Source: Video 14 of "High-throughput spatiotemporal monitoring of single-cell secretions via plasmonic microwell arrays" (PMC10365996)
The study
The authors place single cells in microwells on a gold nanohole sensor and image, without labels, where and when secreted molecules bind the surface around each cell.

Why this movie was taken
It is part of a test of antibody (IgG) secretion around cell division. It covers one mouse hybridoma cell, the mother cell, before it divides; its daughters are in separate videos. The surface carries protein A/G, which captures IgG. This is a computed map, not a picture of the cell: colour is the absolute change in transmitted light since the first frame, after background correction (dark blue 0, dark red 2500 on the colour bar), taken as IgG bound to the surface. Positions occupied by the cell are masked out, so the cell itself is not seen. The dotted circle is not explained; it may be the microwell border or the analysed region. One panel; printed clock 0 to 160 min, 17 frames, about 10 min apart. No scale bar.

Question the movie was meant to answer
Does IgG signal appear around the mother cell before division and, if so, when, where and how does it change over time?

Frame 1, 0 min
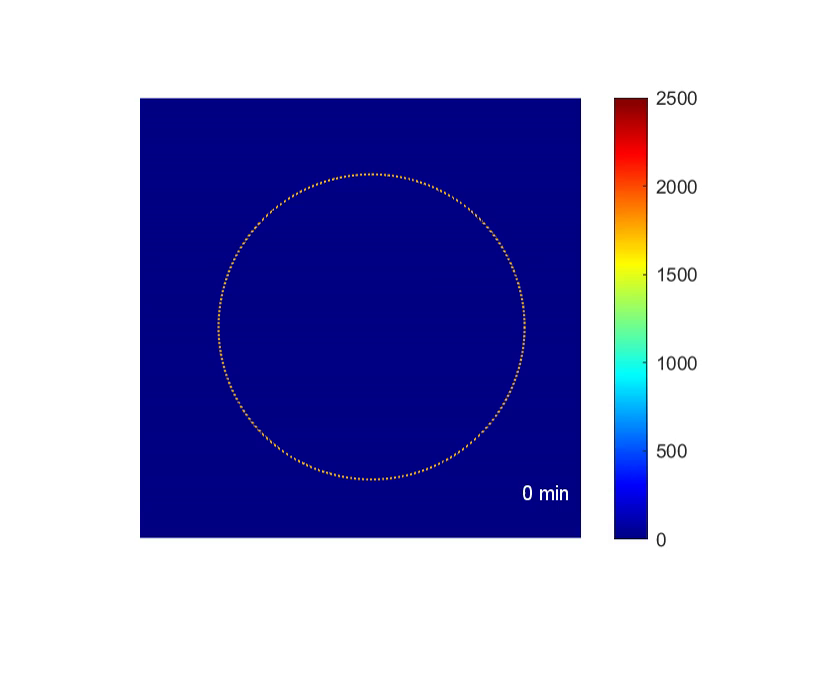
A single mouse hybridoma cell, a fusion of an antibody-making B cell with a myeloma cell, sits on the sensor before it divides. Hybridomas generally make IgG continuously: heavy and light chains assemble in the endoplasmic reticulum, gain their mature sugars in the Golgi, and leave in vesicles that fuse with the plasma membrane. Released IgG should then diffuse through the medium until protein A/G on the gold grips its Fc region. Bound protein raises the local refractive index and so alters light transmission through the nanoholes, which makes the map a record of captured antibody rather than of the cell, whose own footprint is masked out.

The experiment asks whether the mother cell secretes during the hours before division, and whether IgG lands evenly around it or mainly on one side. Capture close to the cell would favour a local source, although its pattern would also depend on diffusion and on free binding sites.

At 0 min the map is uniformly at zero, inside and outside the dotted circle. This is the reference from which change is measured, so it cannot show that the cell is silent; IgG may already be bound, and secretion may already be under way. The cell's position and cycle stage cannot be read here.

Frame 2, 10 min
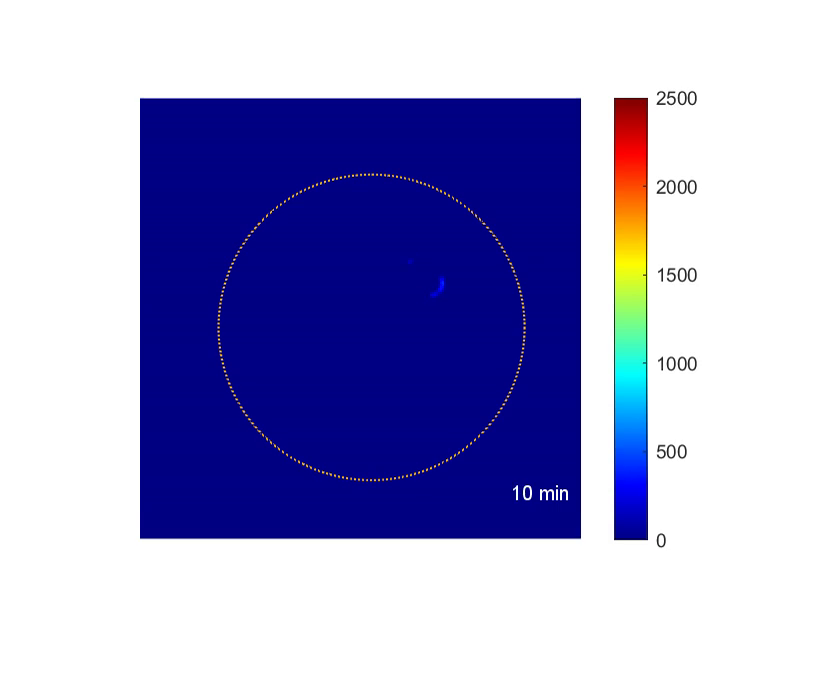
The first IgG capture has probably begun beside the mother cell. Within 10 min a thin crescent of signal appears on the surface, reaching roughly 300 to 400 on the 2,500 scale, along with a much fainter spot a short distance away. The crescent curves around a dark gap and opens toward the spot, as expected if both lie at the edge of the masked cell. The cell would then sit off-centre in the circle.

Free IgG could diffuse widely within minutes, so signal this confined suggests that protein A/G close to the membrane catches antibody soon after release, while what escapes is too dilute to register. The one-sidedness may mean that vesicles fuse mainly on that flank, or that the cell sits closer to the sensor there.

A small shift or shape change of the cell could leave a similar crescent if masking is imperfect, and an absolute map hides the sign of the change. Bound IgG should persist and build up.

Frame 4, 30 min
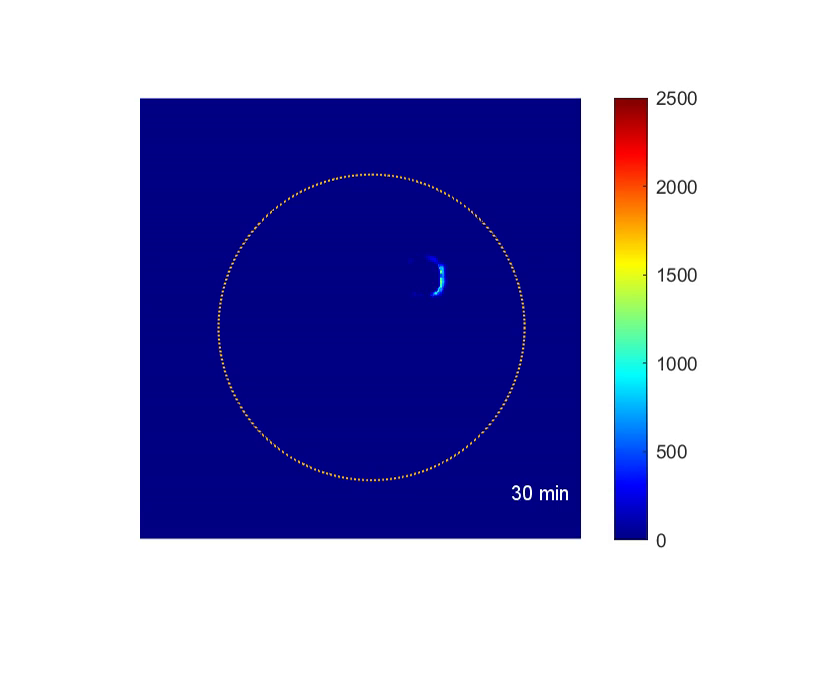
The mother cell's surroundings gain signal fast but still on one flank, which fits continuing IgG release and capture close to the membrane. By 20 min one end of the crescent had jumped to about 1,400, from roughly 200 to 400 ten minutes earlier. By 30 min the strong signal spans the whole flank at roughly 900 to 1,200, and faint patches curve around both ends, tracing part of a rounded cell edge. The opposite flank and the rest of the well stay at zero, so any antibody that escapes stays below detection there.

The end that was strongest at 20 min has since weakened to about 900 at its peak, although its summed signal falls only by about 15%, while the middle rose. The brightfield movie of the same cell shows almost no displacement in these ten minutes, so a visible shift of the cell does not explain the loss. Some antibody may have let go: in other work mouse monoclonal IgG leaves protein A domains more readily than rabbit IgG (PMC3179157), although protein A/G may hold it better. Optical fluctuation right at the cell edge is at least as likely. Polarised secretion remains plausible, but unproven.

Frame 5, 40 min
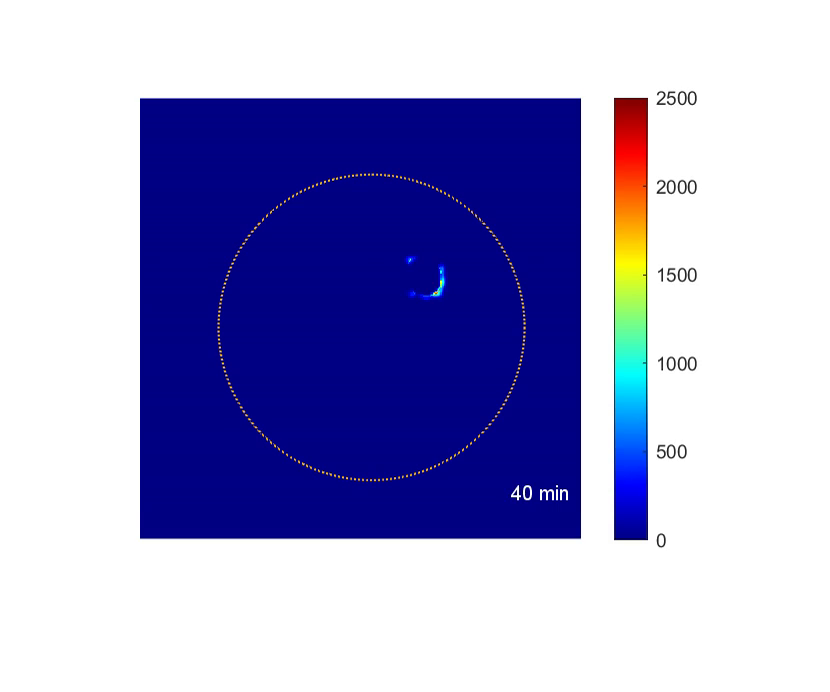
The mother cell's surroundings probably keep capturing IgG, but the pattern is being reshaped more than built up: the summed signal of the main flank rises only slightly. One end of the crescent climbs from about 900 to nearly 1,800, the middle reaches about 1,500, and a weaker arc now extends from that end along the cell edge. On the opposite side, two barely visible patches sharpen into separate spots, one near 700 and one near 500, so signal is no longer confined to a single flank, though it remains strongly uneven.

Meanwhile the other end of the crescent fades, and the faint patch curving beyond it disappears. Gains and losses at different parts of the rim within 10 min are hard to get from antibody binding and unbinding alone. The brightfield movie shows the cell moving by only about 1% of its diameter in this interval, so a large shift is excluded; a slight change at the cell margin, or optical fluctuation there, may contribute. Surface farther away stays at zero, so any detected capture still hugs the cell. Neither division nor a fixed secretory pole can be inferred.

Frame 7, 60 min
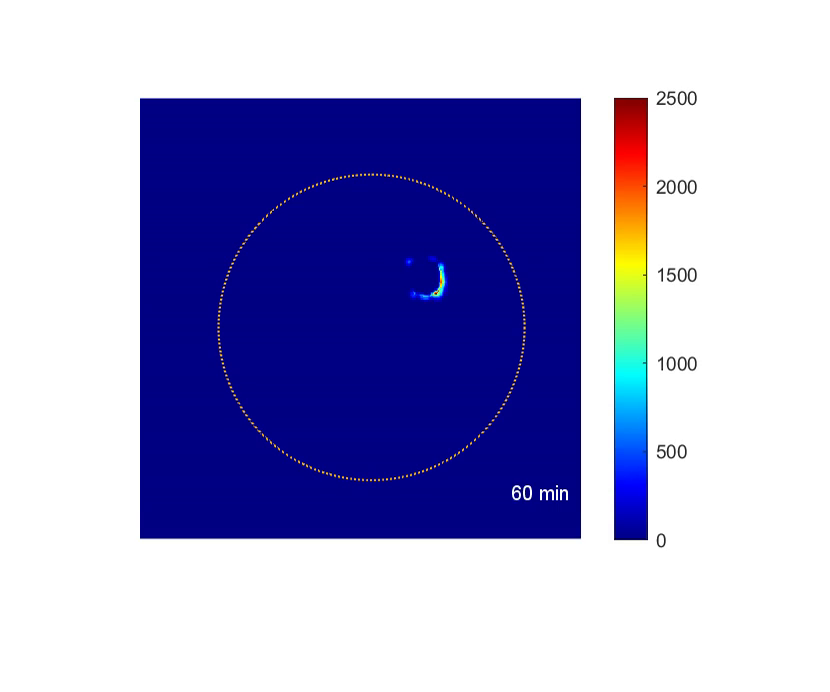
The mother cell probably keeps releasing IgG, and the flank makes its largest single gain: its summed signal doubles between 40 and 50 min, then slips by about a tenth at 60 min. The crescent holds its position while its middle climbs from about 1,500 to 2,000, and its strongest point is at the top of the scale, where further gain would not show. The arc along the adjoining edge strengthens from about 400 to 950, then settles near 750.

A competing cause appears in the same interval. The brightfield movie shows the cell drawing back from this flank, by about 6% of its diameter since the start, while its footprint shrinks by about 7%. Newly uncovered surface could carry IgG caught beneath the cell or simply look different without it. The signal also covers ground just outside the cell's starting edge, so retreat alone is unlikely to explain it all.

The larger spot across the cell rises from about 700 to nearly 1,600 at 50 min, then drops to about 500 as the cell edges toward it. Such a loss is better explained by covering or optical change at the margin than by release of captured antibody. The persistent flank is the better candidate for IgG accumulation, and it fits local release. Surface farther away stays at zero.

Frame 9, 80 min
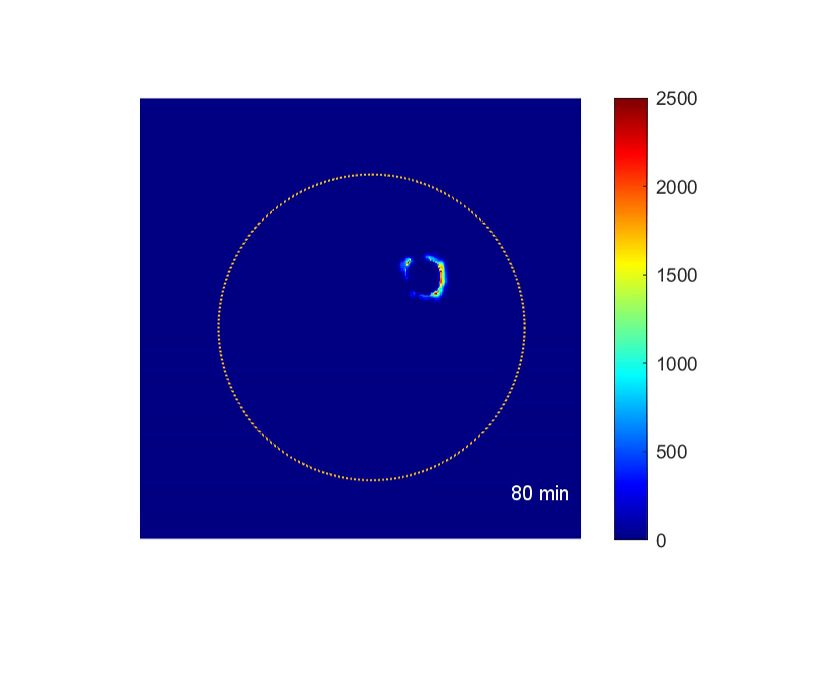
The mother cell probably continues to release IgG, but the middle of its strongest flank is levelling off while new signal appears elsewhere along its edge. The crescent's middle stays near 2,000 and its peak at the top of the scale, whereas its weaker end climbs to roughly 1,500 or more and, starting by 70 min, extends as an arc of about 650 to 1,000 around the adjoining edge. The flank's summed signal rises by about a quarter. The brightfield movie shows the cell holding its position and size over these 20 min, so this gradual spread fits continued capture better than further retreat of the cell; sites on the older part of the flank may be filling up.

Across the cell, the spot that had faded stays weak at 70 min, then by 80 min becomes a patch peaking near 1,500 with a tail along the edge. No matching movement of the cell is visible, so neither newly exposed surface nor a local burst of secretion is established, and optical fluctuation at the cell edge remains possible. The arc at the crescent's other end meanwhile weakens from about 750 to 500, unlike stable capture. Signal now outlines more of the cell, so a single secretory pole looks less certain.

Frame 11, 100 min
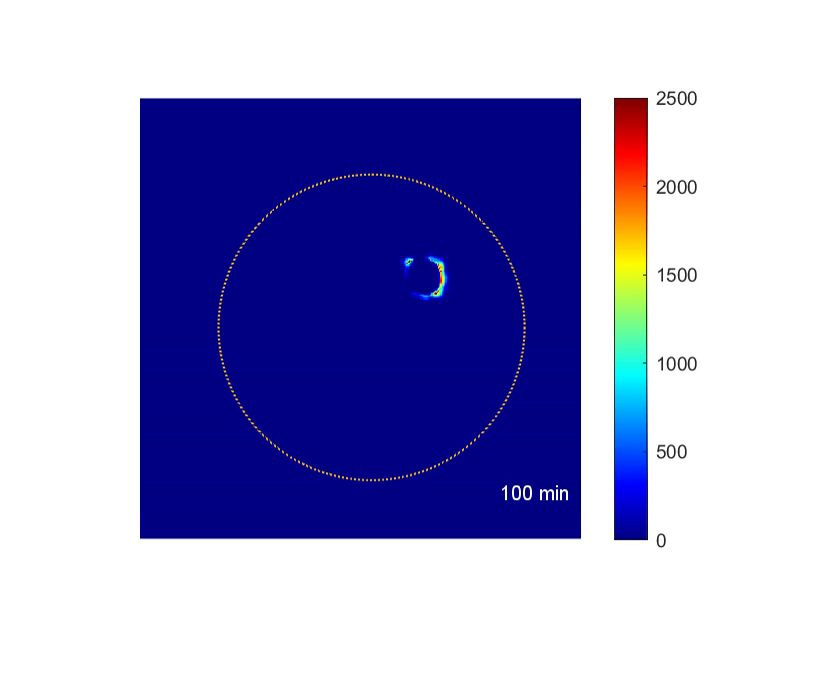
The mother cell's main flank reaches its greatest summed signal at 90 min, nearly a fifth above 80 min, and falls back by 100 min, so net capture has slowed, whether from filled protein A/G sites, less release or both. The crescent's middle barely changes, staying at about 2,000 to 2,200 with its peak at the top of the scale; the gain and loss come mainly from its far end and the arc beside it, which touches about 1,400 before weakening to about 600 to 900.

Across the cell, the patch almost vanishes at 90 min, then returns by 100 min as a compact spot near 1,200. This see-saw would fit a small shift that covers one side while uncovering the other. The brightfield movie supports that only in part: the cell moves back from the spot by about 2% of its diameter between 90 and 100 min, but it scarcely moved while the patch was vanishing. Alternating bursts of secretion are not needed, and optical change at the edge without movement remains possible. The other arc regains a little signal, to about 650.

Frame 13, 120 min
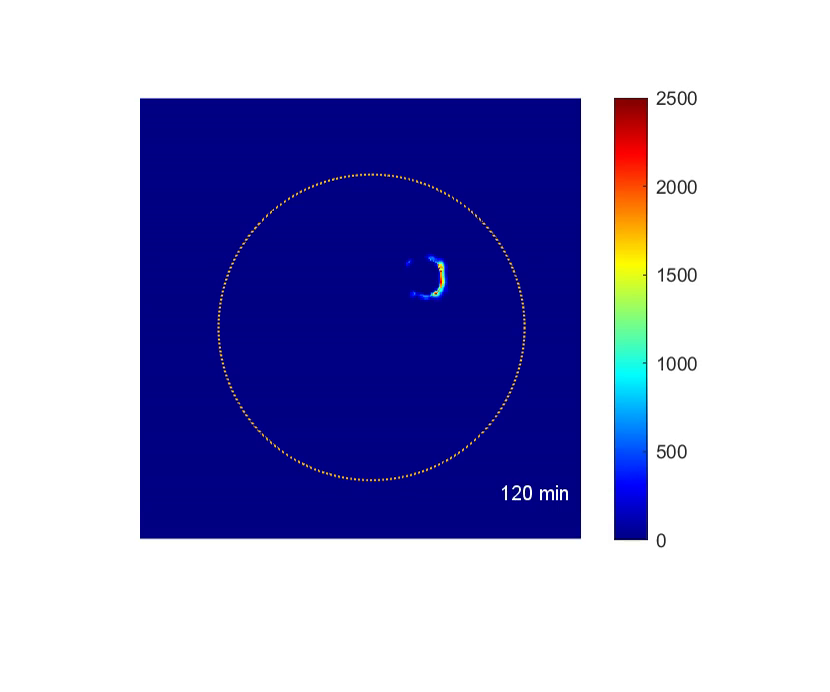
The mother cell's main flank keeps its signal in the middle without clear net gain, so the plateau there has lasted about an hour. The crescent's middle stays near 2,000 to 2,200, with small peaks at the top of the scale. Protein A/G probably still holds much of the earlier antibody, but a flat signal cannot show whether the cell has slowed its release or the nearby sites are full.

The spot across the cell disappears by 110 min while the arc beside the crescent's far end strengthens to about 1,100. By 120 min the spot returns only faintly, near 450, and that arc drops to about 500 to 700. The brightfield movie shows practically no change in the cell's position or footprint between 110 and 120 min, so a visible rock or change of shape does not explain why the arc weakens. Small optical fluctuations at the cell edge may be enough, and rotation of a round cell could not be seen. The other arc stays near 500 to 700 and a weak patch reappears at its tip, too small to establish new secretion. The surface farther away stays at zero, and the cell remains single.

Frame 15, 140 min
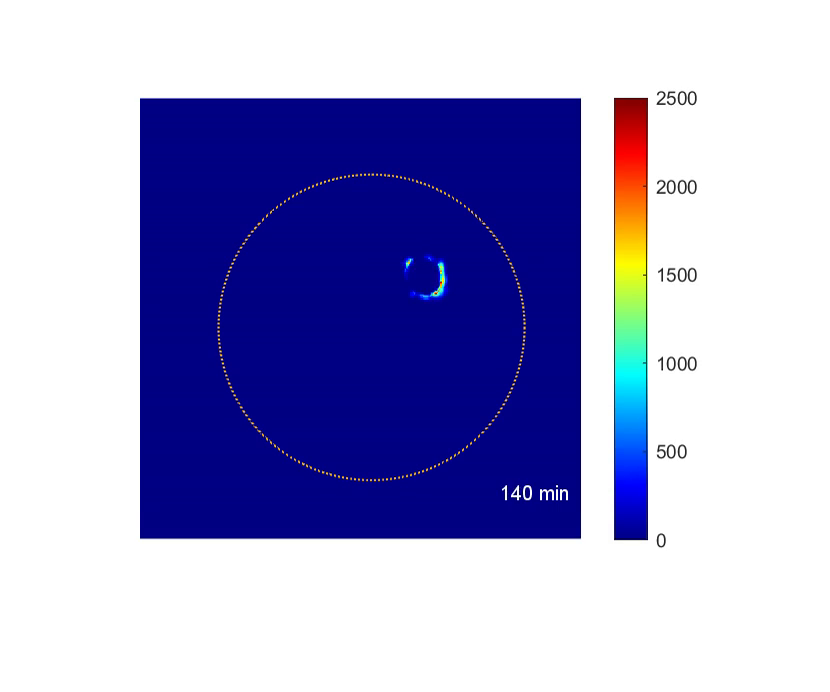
The middle of the mother cell's main flank loses signal for the first time since its plateau began, so part of that plateau was probably not stably captured IgG. By 130 min the crescent's middle and far end fall from about 2,000 to roughly 1,000 to 1,500, and the summed signal of the middle drops by about a fifth. By 140 min they recover only partly, to about 1,300 to 1,700 with a few higher points, while the peak at the other end stays at the top of the scale.

A secretory pause would only stop the gain, so the fall needs another cause. The brightfield movie shows no clear displacement of the cell at 130 min, which leaves an optical fluctuation at the cell edge or some release of IgG from the surface; mouse IgG can leave protein A domains fairly readily in other work (PMC3179157), but even release across the middle would be expected to touch the other end too.

Across the cell, the spot is almost gone at 130 min, then returns near 1,500 to 1,800 with a faint tail, as the arc beside the crescent's far end shrinks. Here the cell does move, back toward the main flank and away from the spot by about 2 to 3% of its diameter, so uncovering is a fair explanation for this return. The cell is already rounded throughout, and nothing here shows mitosis.

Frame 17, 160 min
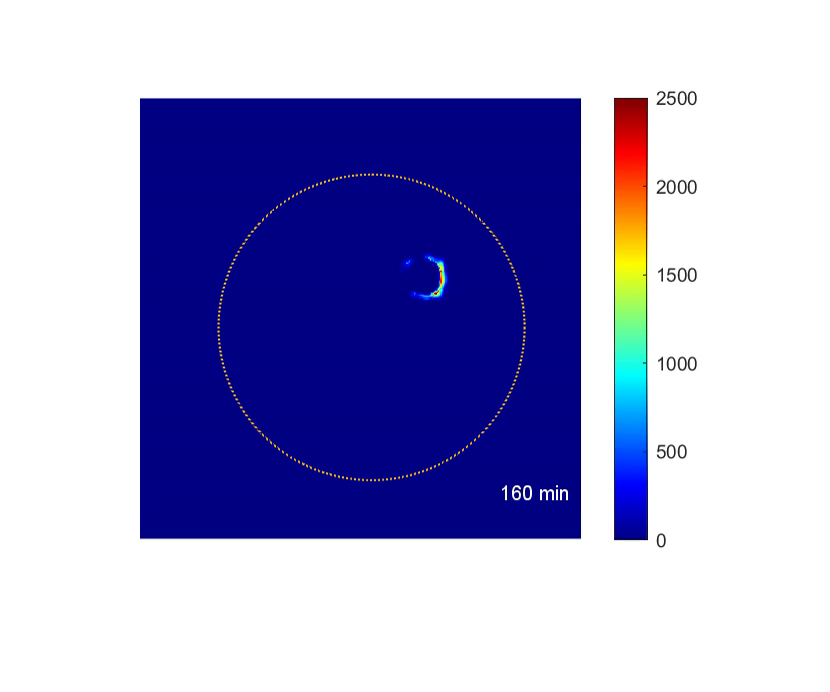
The mother cell's main flank regains the signal it lost, already by 150 min, when its middle reaches about 2,100 to 2,400, a little above the earlier plateau; by 160 min it settles back to roughly 2,000 to 2,200. The brightfield movie shows the cell drawing back from this flank by about 2% of its diameter at 150 min, so the return fits surface being uncovered that still holds IgG. Across the cell, the spot falls in steps from about 1,500-1,800 to 600 as the arc beside the crescent's far end strengthens to about 700, the same see-saw as before. Fresh capture may contribute to the recovery, but cannot be separated from movement.

The movie therefore supports signal appearing within 10 min, rising mostly over the first 90 min and staying strongest on one flank, probably from local IgG release before division. A non-secreting mother cell mapped on the same scale shows only a small patch beside it, below about 700 and coming and going, so the strong, lasting flank here stands out from edge fluctuation. It does not establish a secretory pole or a late change in secretion rate, because binding-site filling and cell movement remain possible. The cell is still single at 160 min.

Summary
A hybridoma cell builds IgG in its endoplasmic reticulum and Golgi and releases it by exocytosis. Protein A/G on the sensor should catch this antibody by its Fc region, mostly close to the cell, and so change light transmission locally. Here the signal starts at zero by definition and appears within 10 min as a faint crescent along one side of the masked mother cell. It covers that flank at about 900 to 1,200 by 30 min, doubles in total between 40 and 50 min, reaches about 2,000 in its middle by 60 min, and is greatest in total at 90 min. This rise fits local release and capture of IgG.

The flank's middle levels off from about 60 min, drops by about a fifth at 130 min and recovers by 150 min. Weaker arcs extend from both ends, while a spot on the opposite side comes and goes from 40 min onward. The brightfield movie of the same cell shows a single rounded cell that draws back from the flank by about 6% of its diameter and shrinks by about 7% in the first hour, then moves only slightly. That movement may add to the map, but it does not match every later loss, so fluctuation at the cell edge must also contribute. Surface farther away stays at zero. Division is not seen.

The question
Largely answered. Signal does appear around the mother cell before the reported division: faintly at 10 min, clearly by 30 min, and rising mostly until 60 to 90 min. It stays next to the cell and strongest on one flank, as the 30, 80, 120 and 160 min frames show. After 90 min there is no lasting net gain on that flank. This agrees with the half-sigmoid profile named in the title of the matching brightfield movie.

Local IgG secretion is the likeliest source. The paper's map of a non-secreting mother cell, on the same scale, shows only one small patch that comes and goes and stays below about 700, although that cell shrinks by a similar amount and its edge also changes brightness. That comparison is a single cell, and it may have been called non-secreting from the same signal, so blocked capture would be a stronger test. The movie also cannot give the absolute secretion rate or the time left before division.

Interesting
First, the crescent hardly widens between 80 and 160 min. If nearby protein A/G had simply filled, continuing IgG should bind farther out; around the daughters, in their own map, signal keeps rising and a halo spreads outward after about 220 min. The mother's plateau may therefore reflect slower release, although antibody below the detection limit would be missed. Confidence is low to moderate. Adding purified IgG afterwards would reveal free sites, and brefeldin A should stop a secretion-driven rise.

Second, the main flank persists for over two hours, and it is the side the cell draws back from in the first hour. The cell may direct vesicles there, sit closer to the sensor there, or uncover surface that had caught IgG beneath it. The signal goes on growing to 90 min after the retreat has stopped, and much of it lies outside the cell's starting edge, which favours capture over uncovering alone. Confidence is high in the asymmetry and low in its cause. Imaging the Golgi and the cell's contact area together with the map would separate these.

Third, the opposite spot comes and goes, peaking at 50, 80, 100 and 140 min. Its drop after 50 min and its returns at 100 and 140 min coincide with small cell movements, but its return at 80 min does not, and overall spot strength does not follow cell position. Mouse IgG can leave protein A domains fairly readily (PMC3179157), yet the returns are too sharp for binding alone. Movement is thus only a partial explanation; confidence is low. If the cause is optical, fixed non-secreting cells should flicker in the same way, and signed maps taken every minute would show both increases and decreases at the edge.

